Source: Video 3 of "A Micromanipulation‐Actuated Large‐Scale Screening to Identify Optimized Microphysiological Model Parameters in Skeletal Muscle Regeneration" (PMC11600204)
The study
The authors grow mouse C2C12 myoblasts in thin GelMA hydrogel fibres, differentiate them into fibre-shaped "myobundles", and hang each across two probes in solution to measure its viscoelasticity and contractile force.

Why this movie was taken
It belongs to the tests of contractile force under chemically induced hypoxia (cobalt chloride, CoCl2). The movie opens with a title card, then shows two panels side by side: 0 µM CoCl2 (left) and 20 µM (right). The printed stimulation settings are 1 Hz, 10 ms pulses, 5 V/cm; the paper used 1–5 Hz, so check the label. In the setup, a myobundle is held between a moving probe and a thin quartz sensing probe, and force is calculated from the sensing probe's deflection, filmed from above. Parts are not labelled in the panels. No fluorescent marker is mentioned for this movie. No clock or scale bar is visible in the frames supplied; playback speed is not stated.

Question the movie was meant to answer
Does anything move during electrical stimulation, with what rhythm and size, and do the two CoCl2 conditions differ?

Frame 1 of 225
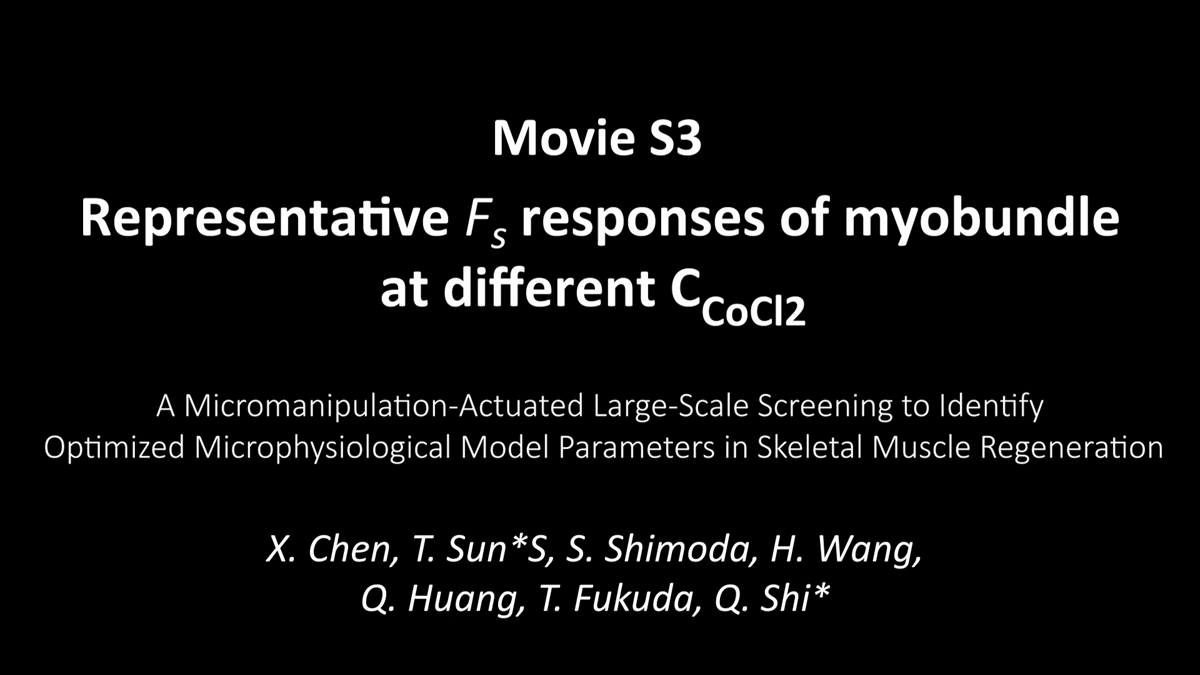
A myobundle is a small engineered muscle: C2C12 myoblasts in a GelMA fibre are differentiated so that they fuse into multinucleated myotubes, ideally aligned along it. In skeletal myotubes generally, an electrical pulse depolarises the membrane, voltage sensors open ryanodine receptors, and calcium leaves the sarcoplasmic reticulum. Calcium binding to troponin lets myosin pull on actin; calcium pumps then end the twitch. Here the summed pull must pass through the soft gel to bend the quartz probe, so deflection reports myotube number, maturity and synchrony as well as crossbridge force. At 1 Hz, healthy myotubes should relax between pulses and give separate twitches rather than a fused tetanus.

The experiment asks whether CoCl2 changes that output. Cobalt does not itself remove oxygen; it inhibits the prolyl hydroxylases that mark HIF-1α for destruction, switching on part of the hypoxia programme. In other muscle cultures this can alter fusion, metabolism and contractile maturation, with effects that depend on dose and exposure, so the direction at 20 µM should not be assumed.

The muscle's present state is unknown: only the title card is visible, announcing myobundle "F_s responses" (probably force at the sensing probe) at different CoCl2 concentrations, with no tissue or contraction yet shown.

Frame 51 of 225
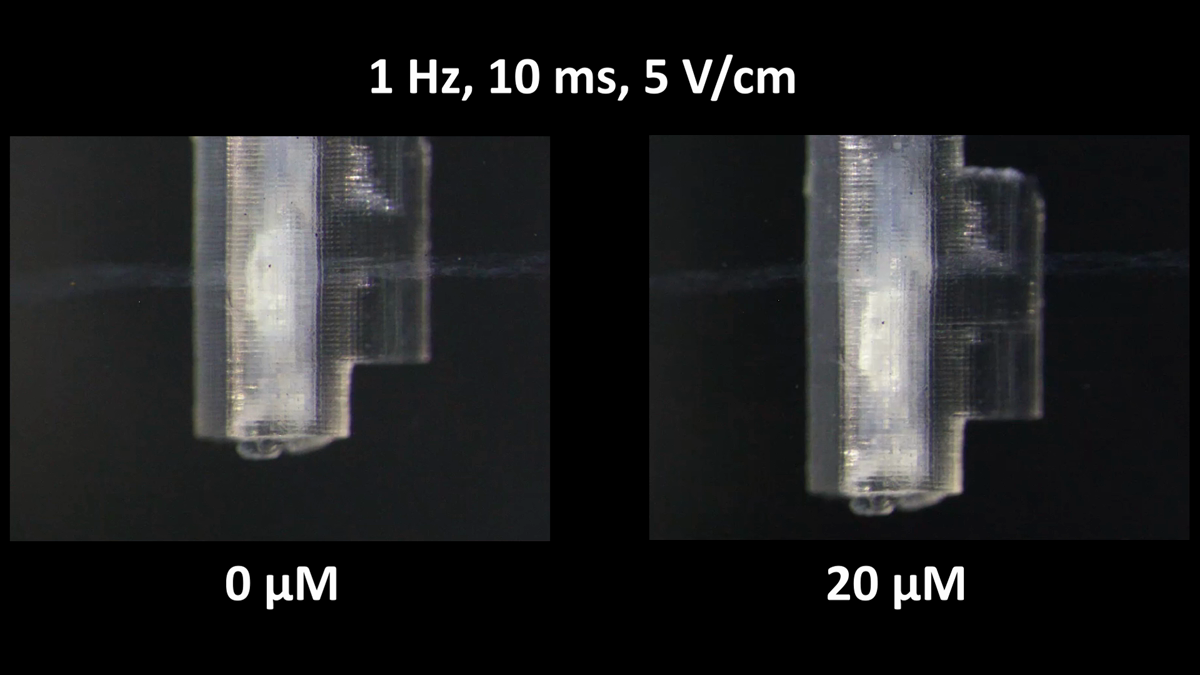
The myotubes in both conditions are now labelled as receiving the same drive: 1 Hz, 10 ms, 5 V/cm. With no motor neurons described in this culture, the field itself would have to depolarise the myotube membranes. For a passive cell aligned with the field, 5 V/cm shifts the end membranes by roughly 25 mV over 100 µm of cell length, so long, fused myotubes should be easier to excite than short or misaligned ones. If CoCl2 altered fusion, it could therefore change how many cells respond as well as how hard each pulls.

No twitch can be read yet, because this is the first view of the 0 and 20 µM panels. The layered upright body matches the part labelled as the sensing probe in the authors' cyclic-loading movie, where rising force draws it toward its side projection. The faint strand crossing it is probably the myobundle, since the loaded fibre crosses the probe in the same way there. Its lengthwise texture fits aligned cells and matrix, though no single myotube is resolved. The bundle hangs nearer the probe's free end at 0 µM than at 20 µM, which reflects mounting rather than force. Only movement from each panel's own resting position would report a pull.

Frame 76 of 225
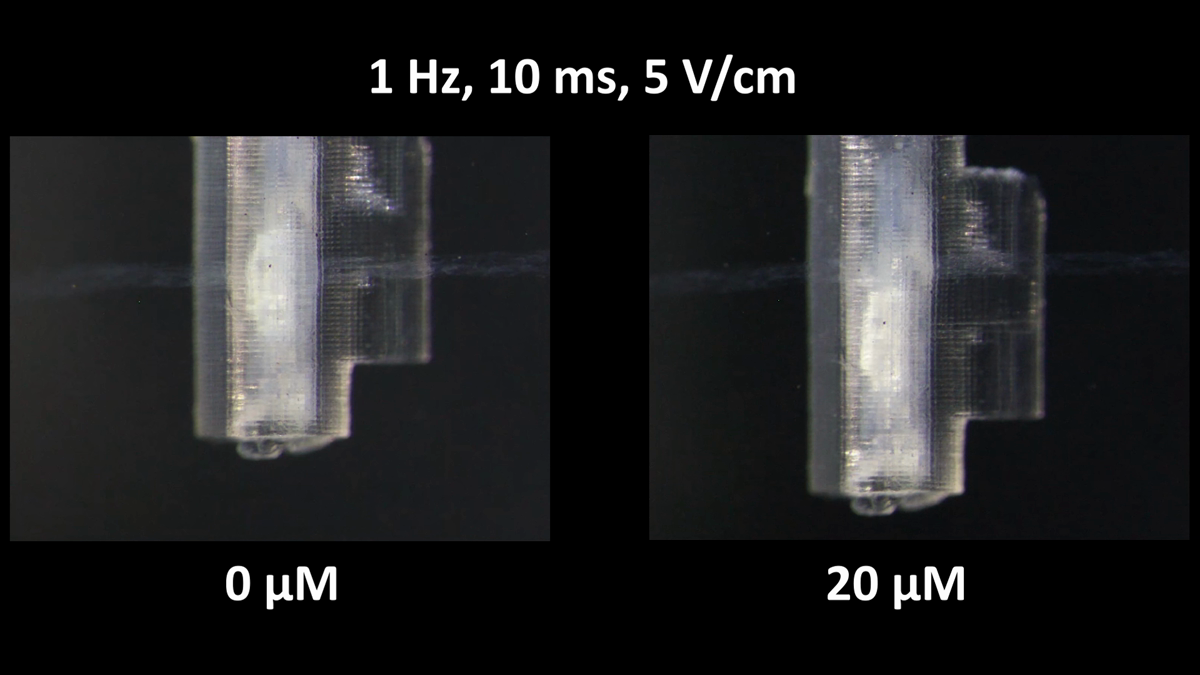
Both myobundles probably make their first paced pull in this interval. The probe rests, then is drawn toward its side projection, the direction that raises force in the authors' loading movie. At 0 µM the pull starts near frame 56, peaks by about frame 68 and is roughly nine-tenths released at frame 76. At 20 µM it starts near frame 60, peaks near frame 72 and is only partly released. The movement is small, about 1.5% of the probe body's width at 0 µM and 1.3% at 20 µM.

The strand moves in step with the probe, while a fixed speck elsewhere in each panel stays put. That fits a living fibre tugging its sensor and rules out camera shake. If myotubes are the source, calcium has risen and crossbridges have pulled hard enough to bend quartz through the soft gel, then begun to let go. In other C2C12 cultures, 1 Hz pulses do evoke calcium rises and contractions in step with each pulse (PMC3534077).

The later start at 20 µM cannot be read as delayed excitation, because no pulse marker shows that the two clips begin at the same phase. Movement passed on from the other probe, out of view, remains possible.

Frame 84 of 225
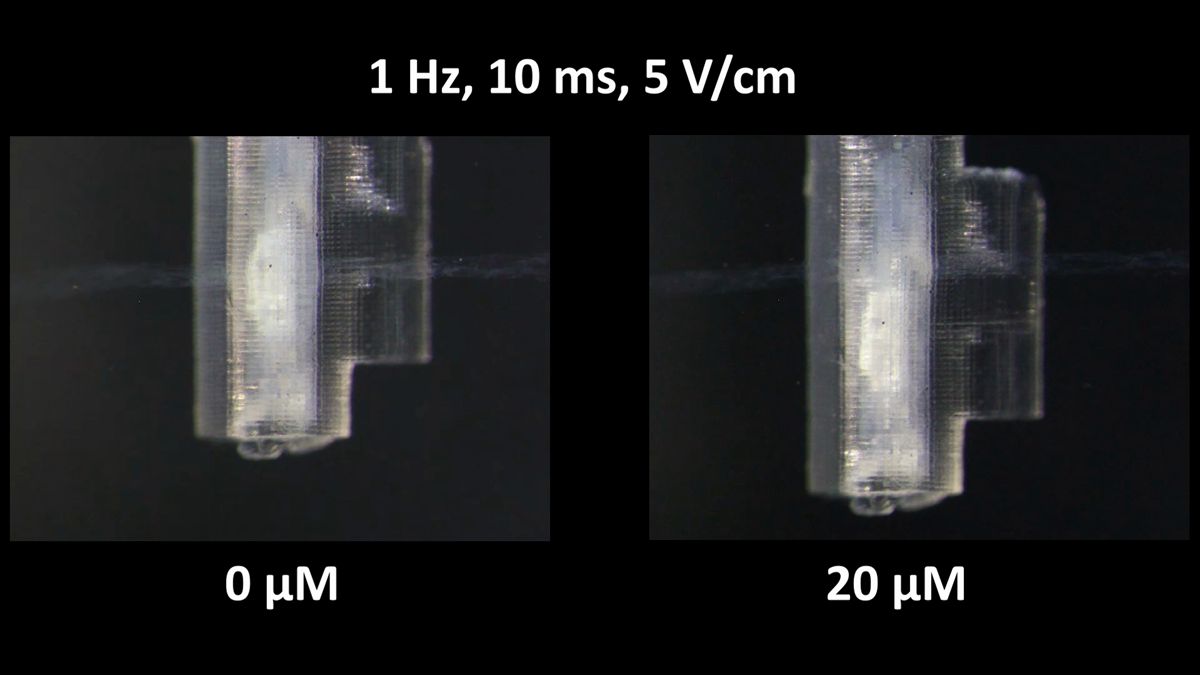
The 0 µM muscle finishes relaxing and starts its second pull, while the 20 µM muscle is still letting go of its first. At 0 µM the probe settles back near its starting position by about frame 81. By frame 84 it has already covered about a quarter of the next movement toward the side projection. At 20 µM the probe moves away from the projection and levels off near frame 82.

Near-complete return at 0 µM suggests that most crossbridges detach between pulls, as calcium pumps clear the cytoplasm and the gel and probe recoil. The probe slows as it nears rest, as expected when a springy probe unloads through a viscous, soft fibre, so the tail of the release need not track calcium itself.

The 20 µM probe recovers only about four-fifths of its first displacement. Residual crossbridge tension could hold it there, but the fibre may equally have crept or bedded in on the probe during its first load. The shift is therefore part of a pull-and-release cycle, though its incomplete return does not by itself show a CoCl2 effect.

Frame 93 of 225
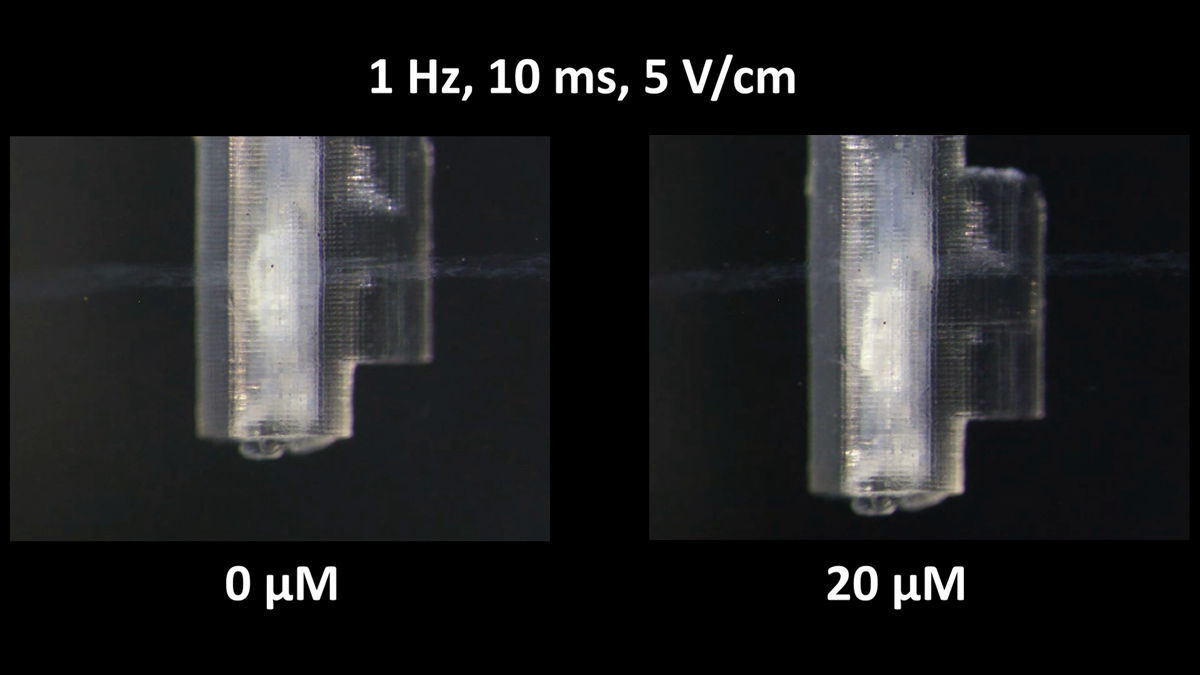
Both myobundles now complete or nearly complete a second pull. At 0 µM the probe is about midway toward its side projection near frame 85 and reaches its pulled position by about frame 93. At 20 µM it stays relaxed until about frame 87, then covers some four-fifths of its own smaller pull by frame 93. The hold at 0 µM is therefore probably peak tension, with crossbridges still cycling while calcium is raised, rather than rest.

The strand beside the projection travels farther than the probe it pulls on, about 1.8 times as far at 0 µM, and lies slightly flatter when pulled. This visible stretch of bundle is thus being drawn out rather than shortening. Active shortening, if it is the source, must come from farther along the bundle, toward the other probe and out of view. The segment near the sensor would then act as a spring in series, absorbing part of the shortening before it reaches the quartz.

The fibre beside the probe also outran it in the authors' loading movie, where the moving probe did the pulling. The pattern shows where the force comes from, but cannot by itself separate muscle contraction from movement of the far probe.

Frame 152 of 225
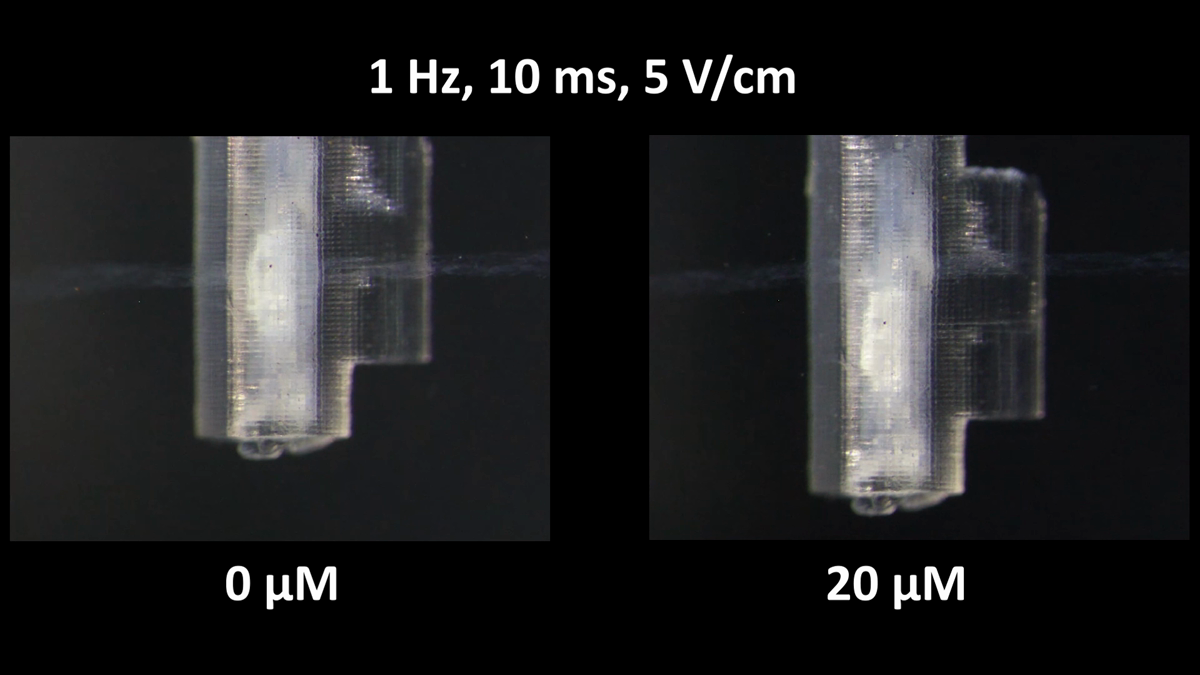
Both myobundles keep a steady rhythm of separate pulls and releases. Over this interval the 0 µM probe relaxes, pulls and relaxes twice in full from its pulled start, and is about two-thirds through a third release at frame 152. The 20 µM probe follows the same cycle a few frames later and is still pulled at frame 152. Each cycle lasts 26 frames in both conditions, as expected if both follow the printed 1 Hz drive and playback is near real time.

Relaxation between pulls argues against tetanic fusion or contracture: calcium is probably cleared within each period in both muscles. The movement is close to symmetrical. On that time scale the probe takes about a quarter of a second to move each way and stays beyond half-displacement for about half a second, far longer than the 10 ms pulse. Slow calcium clearance in immature myotubes, or damping by the gel, could prolong a twitch this way. A square back-and-forth motion passed on by the far probe could look similar.

The 20 µM pulls are smaller, about 0.9% of the probe body's width against 1.5% at 0 µM. That fits weaker transmitted force, perhaps from fewer or thinner myotubes, but one clip of each cannot exclude a poorer attachment.

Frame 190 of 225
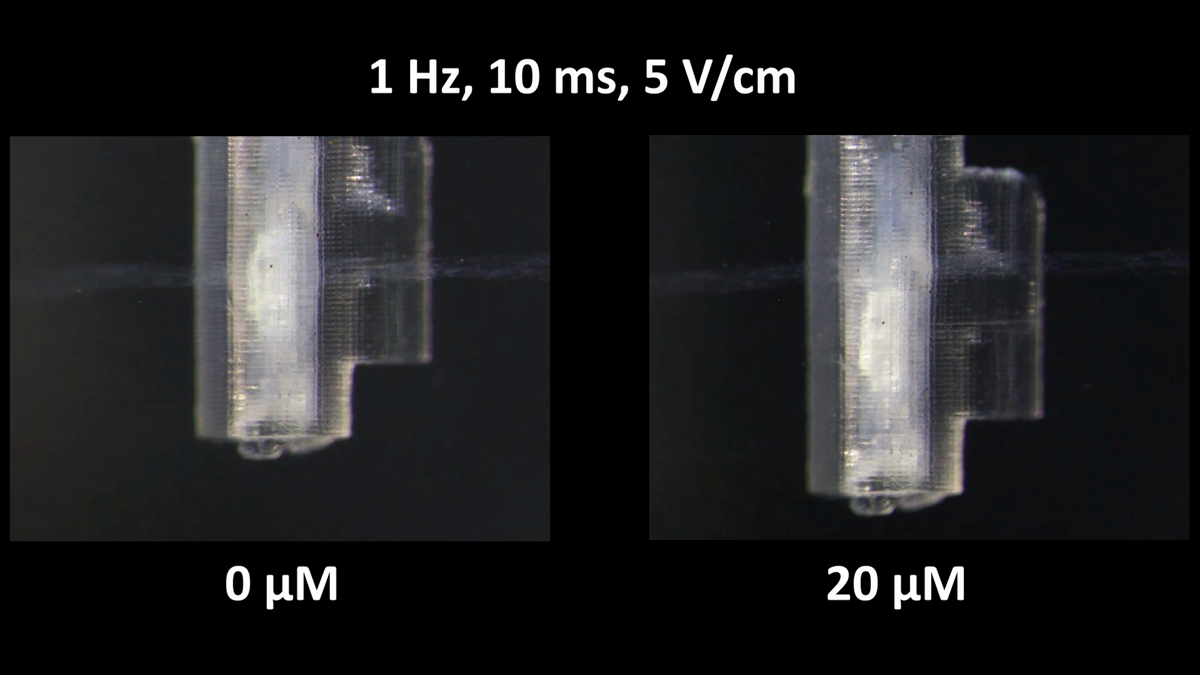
Both muscles run through another full pull and release, but end this interval in opposite phases. The 0 µM probe relaxes by about frame 159, is pulled again by frame 172, relaxes by frame 185, and is midway into the next pull at frame 190. The 20 µM probe, pulled at frame 152, goes through the same sequence later and is relaxed at frame 190. Its displacement between those two frames is therefore twitch phase rather than drift.

The 20 µM pull is still about 40% smaller than the 0 µM pull, yet it reaches its peak and lets go no more slowly. Smaller but not slower movement would fit fewer force-bearing crossbridges or myotubes better than delayed calcium clearance, although gel and probe mechanics may set the visible pace in both. In other C2C12 engineered muscles, true low oxygen (5% and 1%) cut maximal force by more than half and shrank the myotubes (PMC5518201); cobalt mimics only part of that state.

Matching surface marks suggest the same probe tip serves both panels, making different probe stiffness less likely. The tip moves without visible tilt, so the different attachment height should matter little. Grip on the probe and bundle quality could still differ, so a CoCl2 effect on force remains unproven.

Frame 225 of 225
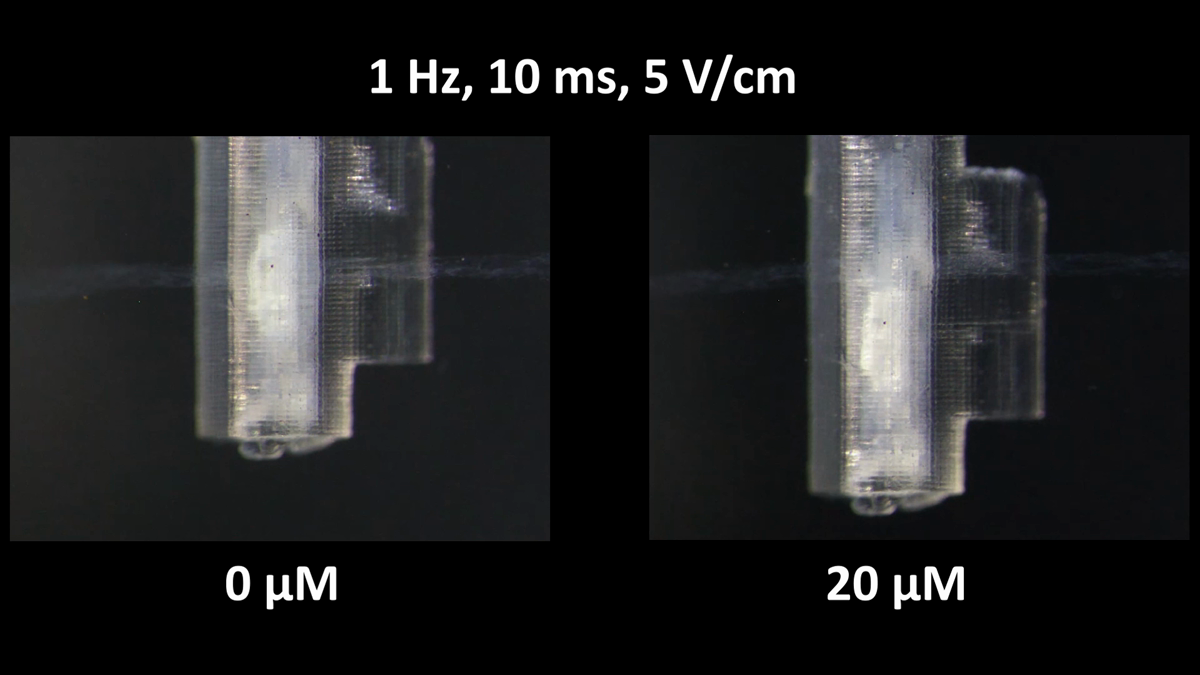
Both myobundles are pulling as the movie ends. The 0 µM probe completes one pull near frame 198, relaxes by about frame 211, and is close to its pulled position toward the side projection again at frame 225. The 20 µM probe does the same about five frames later and is also pulled at frame 225. The final frames therefore show tension, not rest.

The 0 µM muscle has now made seven pulls of nearly equal size, returning to almost the same relaxed position each time. Calcium release and reuptake and crossbridge cycling are probably keeping pace with the pulses, with no sign of fatigue or rising resting tension over this short run. At 20 µM the first pull was the largest; later ones settled at about three-quarters of it, from a resting position slightly nearer the projection. Early creep of the soft fibre, slippage at the probe or incomplete relaxation could each cause that step.

The constant five-frame lag probably reflects how the two separate clips were trimmed, since both keep the same period. The movie supports paced pulling in both conditions and a smaller pull at 20 µM. A CoCl2 effect would need calibrated force, replicate bundles and a recording with the stimulus off.

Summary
Field pulses should depolarise the C2C12 myotubes, releasing calcium so that crossbridges pull through the soft GelMA and bend a sensing probe. After the title (frames 1–50), both panels show that probe, identified from the authors' labelled loading movie, crossed by a faint fibrous strand that is probably the myobundle. Both probes rest briefly, then go through seven pulls toward the side projection, the direction of rising force, with full or partial release between them. Strand and probe move together while fixed specks stay still, so this is not camera motion. Each cycle lasts 26 frames in both conditions, or one second if each answers a 1 Hz pulse. Pull and release take similar times, about a quarter of a second each on that scale, with a pause at each end. Separate cycles argue against tetanic fusion or contracture. No single myotube or calcium signal is visible.

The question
Yes, both probes and both bundles move rhythmically, and the two conditions differ in size rather than rhythm. At 0 µM (compare frames 81 and 94) each pull moves the probe by about 1.5% of its body width, nearly the same every time. At 20 µM (compare frames 191 and 204) the first pull is about 1.3% and later ones about 0.9%, roughly 40% smaller than at 0 µM. The panels show the probe at the same size. If it is also the same probe as in the loading movie, with unchanged stiffness, these would be roughly 8 and 5 µN, within the range of published C2C12 twitch forces (PMC9126583). The 1 Hz match remains conditional without a clock or pulse marker, and the 20 µM cycle trails by about five frames, probably because the clips were trimmed differently. One clip of each cannot show that CoCl2 weakened the muscle, since grip on the probe or bundle quality could also differ.

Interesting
First, the strand next to the probe is drawn out during each pull, moving about 1.7–1.8 times as far as the probe. The shortening must therefore come from farther along, out of view. The fibre did much the same in the loading movie, where the other probe did the pulling, so motion of that probe is not excluded here. Confidence that the myotubes are the source is moderate. Filming the whole bundle, with the stimulus off and then with myosin inhibited, would settle it.

Second, the probe stays beyond half-displacement for about half of each cycle, far longer than a 10 ms pulse, and moves back about as fast as it moved out. Slow calcium clearance, damping by the gel or a driven motion could each do this; confidence in any one is low. Recording calcium, pulse times and force together would separate them, and 2–5 Hz trains should fuse if relaxation is truly slow.

Third, the 20 µM pulls are smaller but not slower, and the probe does not fully regain its first resting position. Fewer or thinner myotubes would fit the small size: CoCl2 raised the atrophy marker atrogin-1 in C2C12 myotubes (PMC5494548), and low oxygen weakened engineered C2C12 muscle (PMC5518201). The incomplete return could be creep, slippage or residual tension. Confidence in a CoCl2 cause is low; replicate bundles, myosin staining for fusion and size, and calcium imaging would test it.

